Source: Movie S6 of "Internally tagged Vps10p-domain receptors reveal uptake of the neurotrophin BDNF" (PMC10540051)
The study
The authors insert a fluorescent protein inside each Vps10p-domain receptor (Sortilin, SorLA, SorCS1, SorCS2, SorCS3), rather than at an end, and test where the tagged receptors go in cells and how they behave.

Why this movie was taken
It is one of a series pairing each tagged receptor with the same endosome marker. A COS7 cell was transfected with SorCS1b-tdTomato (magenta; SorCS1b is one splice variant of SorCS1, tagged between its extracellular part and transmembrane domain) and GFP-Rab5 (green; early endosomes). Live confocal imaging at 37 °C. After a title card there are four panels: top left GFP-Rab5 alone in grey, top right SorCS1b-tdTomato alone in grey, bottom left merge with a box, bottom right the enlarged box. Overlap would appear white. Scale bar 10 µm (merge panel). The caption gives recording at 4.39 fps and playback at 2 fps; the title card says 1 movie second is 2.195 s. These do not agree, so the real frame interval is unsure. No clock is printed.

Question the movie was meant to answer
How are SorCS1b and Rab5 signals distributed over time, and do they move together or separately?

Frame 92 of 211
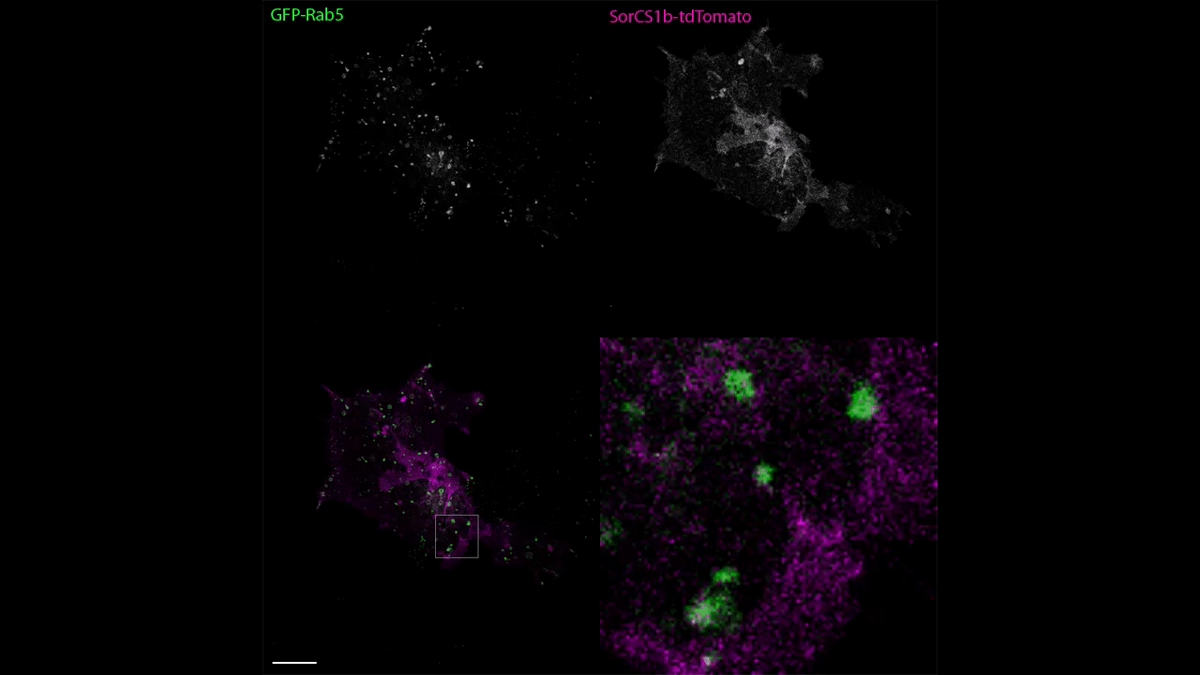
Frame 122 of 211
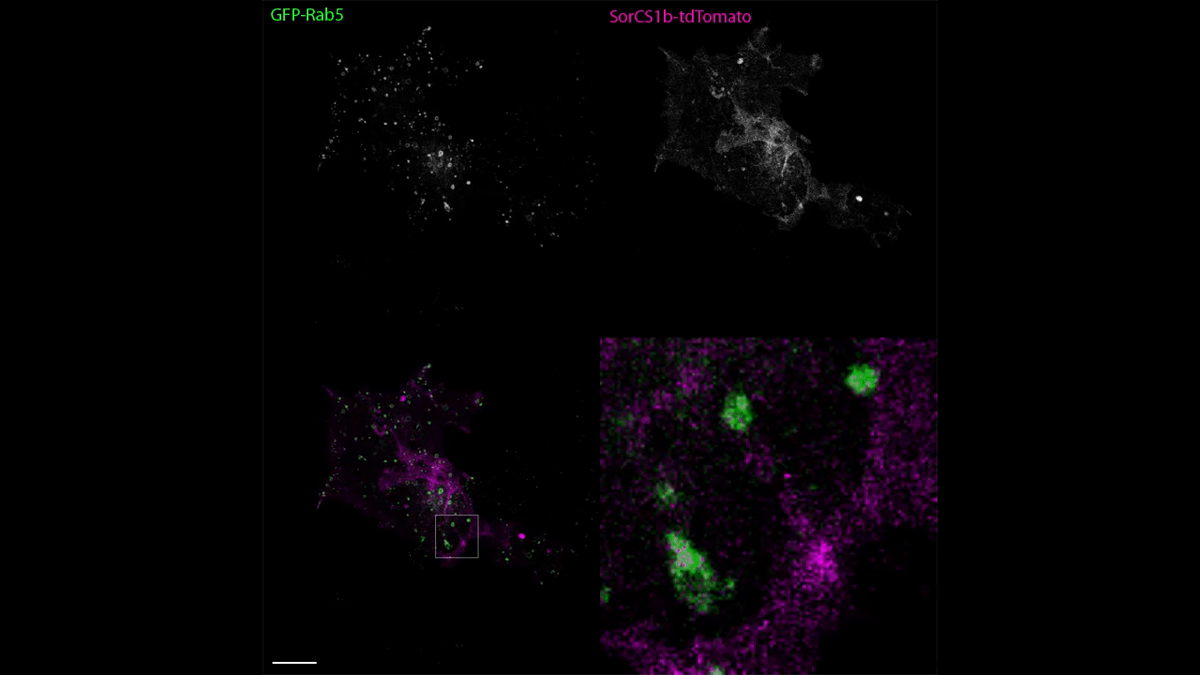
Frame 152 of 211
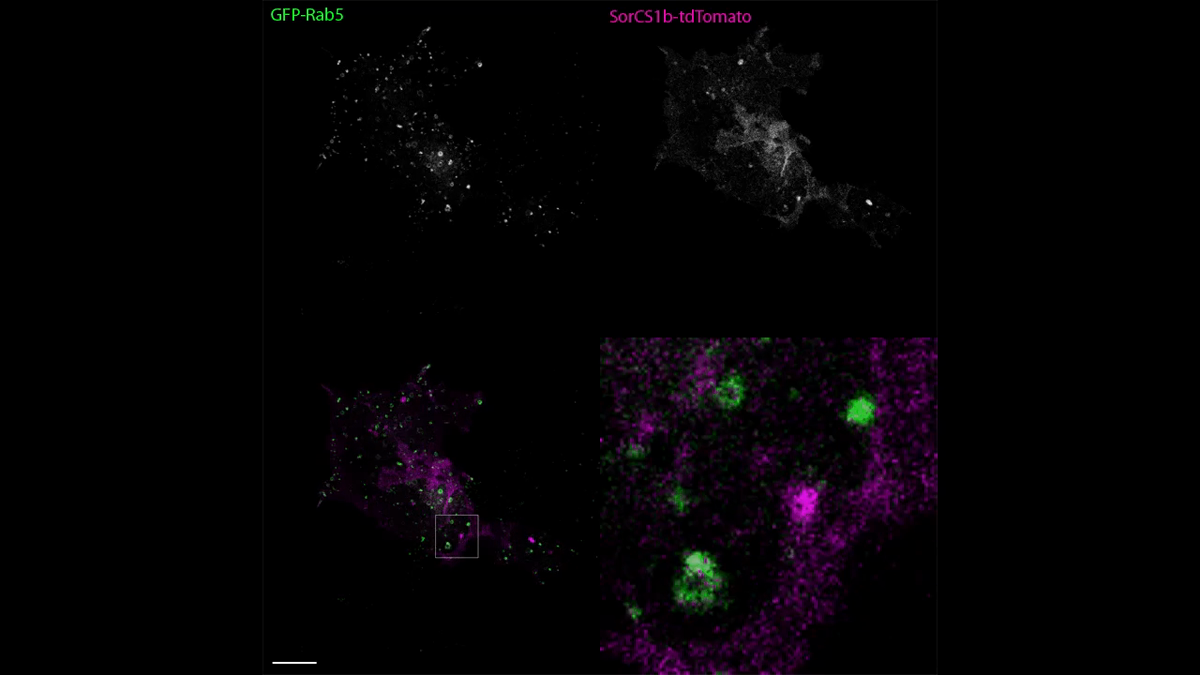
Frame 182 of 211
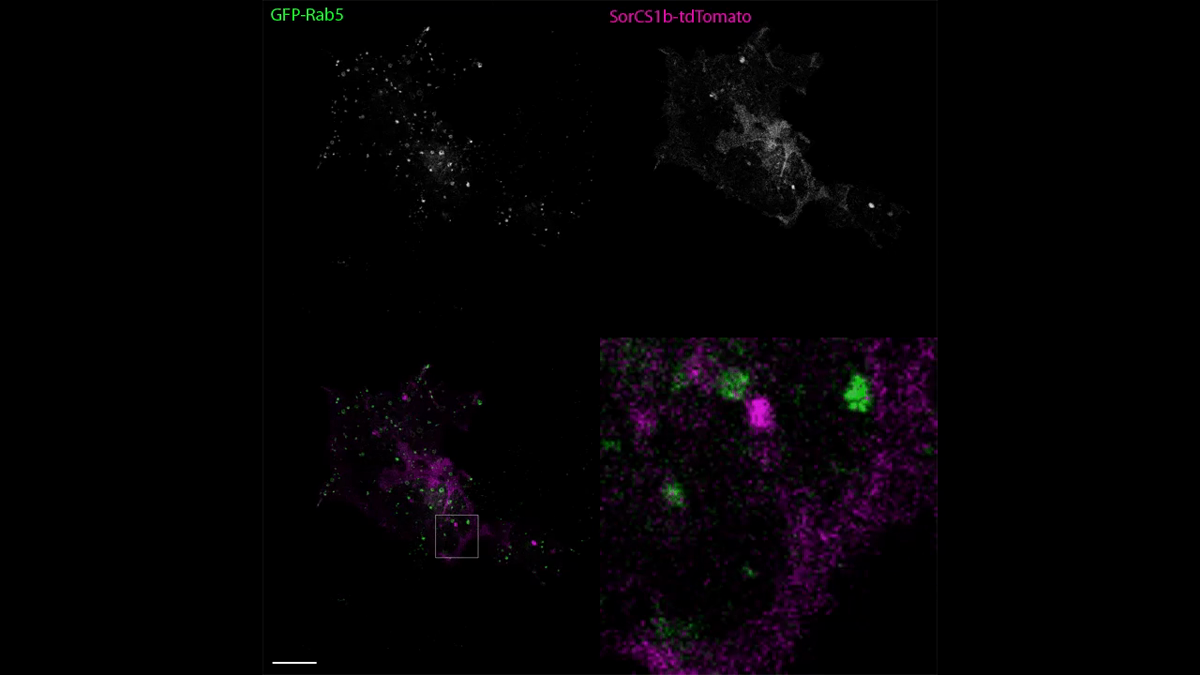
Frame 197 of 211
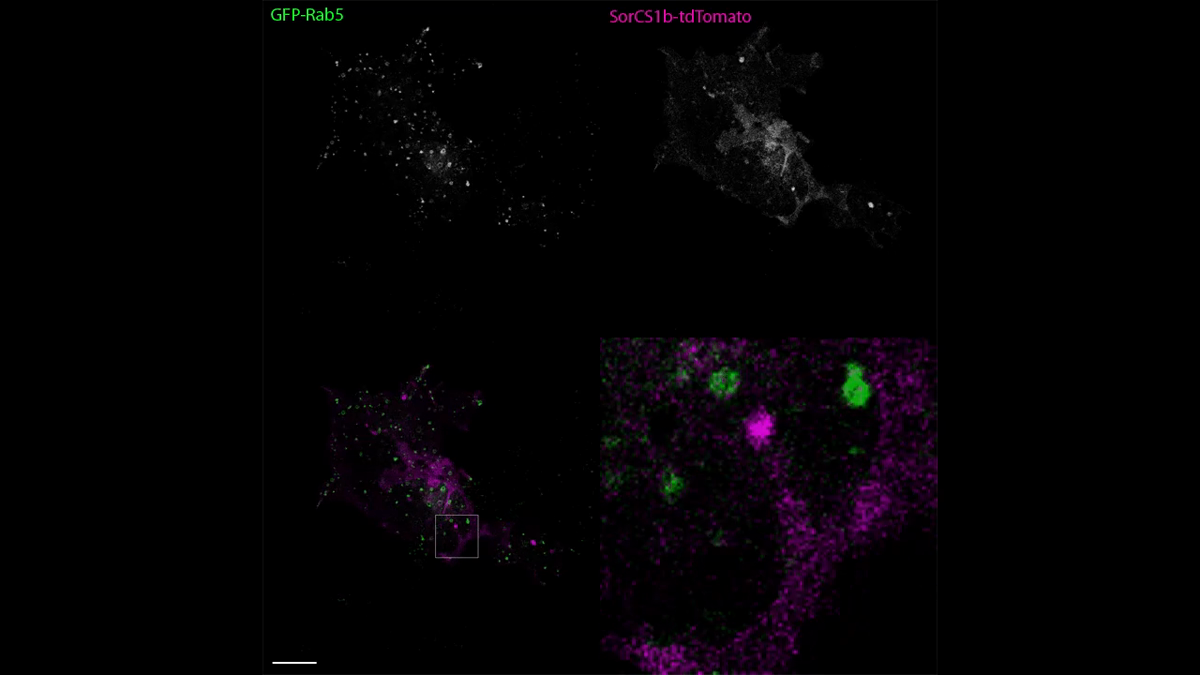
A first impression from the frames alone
A Rab5-poor receptor body condenses from the margin as the margin narrows. Seen: a diffuse bright SorCS1b patch appears in the margin by 107, becomes more compact at 122 to 141, sits at the inner border at 152 and is separate by 169. Over the same images the broad lobe becomes a narrower band. Rab5 is at most a trace at its rim. Established: endocytic vesicles and macropinosomes commonly acquire Rab5 soon after internalisation. Inference: if the body formed from surface membrane, it is either before Rab5 recruitment or uses a Rab5-poor route, which would be notable for a variant regarded as mainly at the surface. It could equally be a recycling or lysosomal body that slid out from under the margin, and the narrowing may be unrelated edge retraction.

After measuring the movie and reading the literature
Receptor spot at cell edge moves inward
In one cell, one bright spot of the receptor SorCS1b with little of the early-endosome marker Rab5 lights up at the cell edge and travels inward; the film does not show that it was made from the edge, and an existing vesicle coming into view is more likely.

Two limits come first. Without a z-series or a surface pulse label the origin of this body cannot be settled, and a focus test did not show a focal-plane shift when it appeared: between the third and fourth images one Rab5 spot was gained, one lost, and median spot brightness was unchanged.

SorCS1b is the variant that lacks an internalisation signal and stays mostly at the surface. The first reader saw a receptor-rich body seem to condense from the margin as the margin narrowed, with little Rab5.

What is seen is one body in one cell, in seven of ten distinct images. From frame 107 a spot rises from a local peak near 50 to 140 and then about 190, and steps inward by up to 2 µm per image, clear of the margin by frame 167. In the grey Rab5 panel it reads 2-14 where typical Rab5 endosomes peak at 42-49, so 'Rab5-poor' holds in all seven images.

'Condenses' does not hold: brightness nearly doubles at an area of 0.55-0.65 µm². 'Narrows' is half right: the lobe bulges from about 1.6 to 2.3 µm and returns, with modest edge retraction. Receptor lost from the margin cannot be matched to receptor gained by the body; the loss is anywhere from none to most of the gain, depending on the baseline.

The likeliest account (about 60%, inferred) is an existing vesicle moving into the optical section under the margin and being carried inward. Of 14 SorCS1b spots followed for at least three images, nine were there at the start, and Rab5-poor ones are common in this cell. One more bright Rab5-poor body appears suddenly in the tail, where the total tail signal rises rather than being rearranged. Against this stand the unchanged focus, the gradual onset and the bulge at the same time; a control endosome also changed area as it brightened, so steady area is only compatible with this account. Formation from surface membrane remains at about 15%.

The paper, citing this movie, already says SorCS1b vesicles are rarely Rab5-positive, with low overlap for Rab5, LAMP1, Vps35 and Rab9 and in neurons. Its figure of this box stops as the patch appears. What is left is one unreported track. Even for a newly internalised body, absent Rab5 over so short a film would not establish an unusual route; Rab succession on macropinosomes runs over about a minute in macrophages. None of three other movies opened shows the event, but none can test SorCS1b with Rab5. Low interest.

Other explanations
R1. Endocytic body or macropinosome newly formed from the margin, before Rab5 or by a Rab5-poor route: 0.15. For: first seen inside the lobe during its bulge, with no focal change in that interval; edge then retracts; a partial margin loss is possible. Against: no shrinkage while forming, no clear matching loss, no visible lumen or ruffle.
R2. Membrane fold or thickening of the lobe that collapses and detaches: 0.10. For: bulge and retraction. Against: after #6 the compact body steps a further 2-3 µm inward at steady brightness.
R3. Fast lateral arrival of an existing body without depth change: 0.12. For: it later steps 1.96 µm in one image; no focal change at #3. Against: it moves only 0.19 µm while brightening from #3 to #4.
R4. Noise, scan streak or encoding artefact: about 0.01. Against: seven images, two panels; the #5 streak is a separate line.
None of these is excluded except R4.

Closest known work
NEAREST: PMC10540051 (opened; source). Same movie; already reports Rab5-poor SorCS1b vesicles. Left as new: only the unreported appearance and inward path of 1 such body.
PMC9673319 (opened, passages; review): says SorCS1b predominates at the plasma membrane with little trafficking activity, citing another study. Same variant; no live margin event.
PMC9880023 (opened, passages): SorCS1b at the surface of COS-7 cells and neurons; no vesicle dynamics in the passages read.
PMC6837583 (opened, passages): SorCS1 with Rip11/Rab11 in early-to-recycling transfer; not shown for the b variant in the passages read.
PMC2726762 (opened, passages): macropinosomes of 0.2-5 µm; Rab21 recruited a minute after Rab5. Different cell and cargo.
PMC9986827 (abstract opening only): Rab5 and Rab21 on distinct early endosomes.
The original SorCS1 isoform trafficking paper (reference 33) was not found by search and not read.

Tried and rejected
Claim dropped after checking: that early whole-cell GFP increase (about 44%) indicates a shifting focal plane at the appearance; the Rab5 spot test shows none in that interval. Median spot ratios are 1.13 and 1.09 in the first two intervals and 0.98-1.06 afterwards, so the early increase precedes the body.
First automatic tracking lost the body at #7-#9; a check used instead. Margin area in a check mixed body and margin; not used. Fixed-threshold edge areas exaggerate retraction through fading. Width at threshold 15 was noise-dominated. Inset GFP may include colour bleed; the grey panel was used. Tail-body areas in a check used a window that lost it at #5-#9 and are discarded. The sudden-appearance test finds the plain tail body, but does not flag the margin body, whose onset is gradual; its one mmc4 hit (208 after 89) is weak and unexamined. Speed cannot be fixed: 0.5-1.8 µm/s only if 1.1 s per image is right. A check failed on memory for two movies and was rerun.

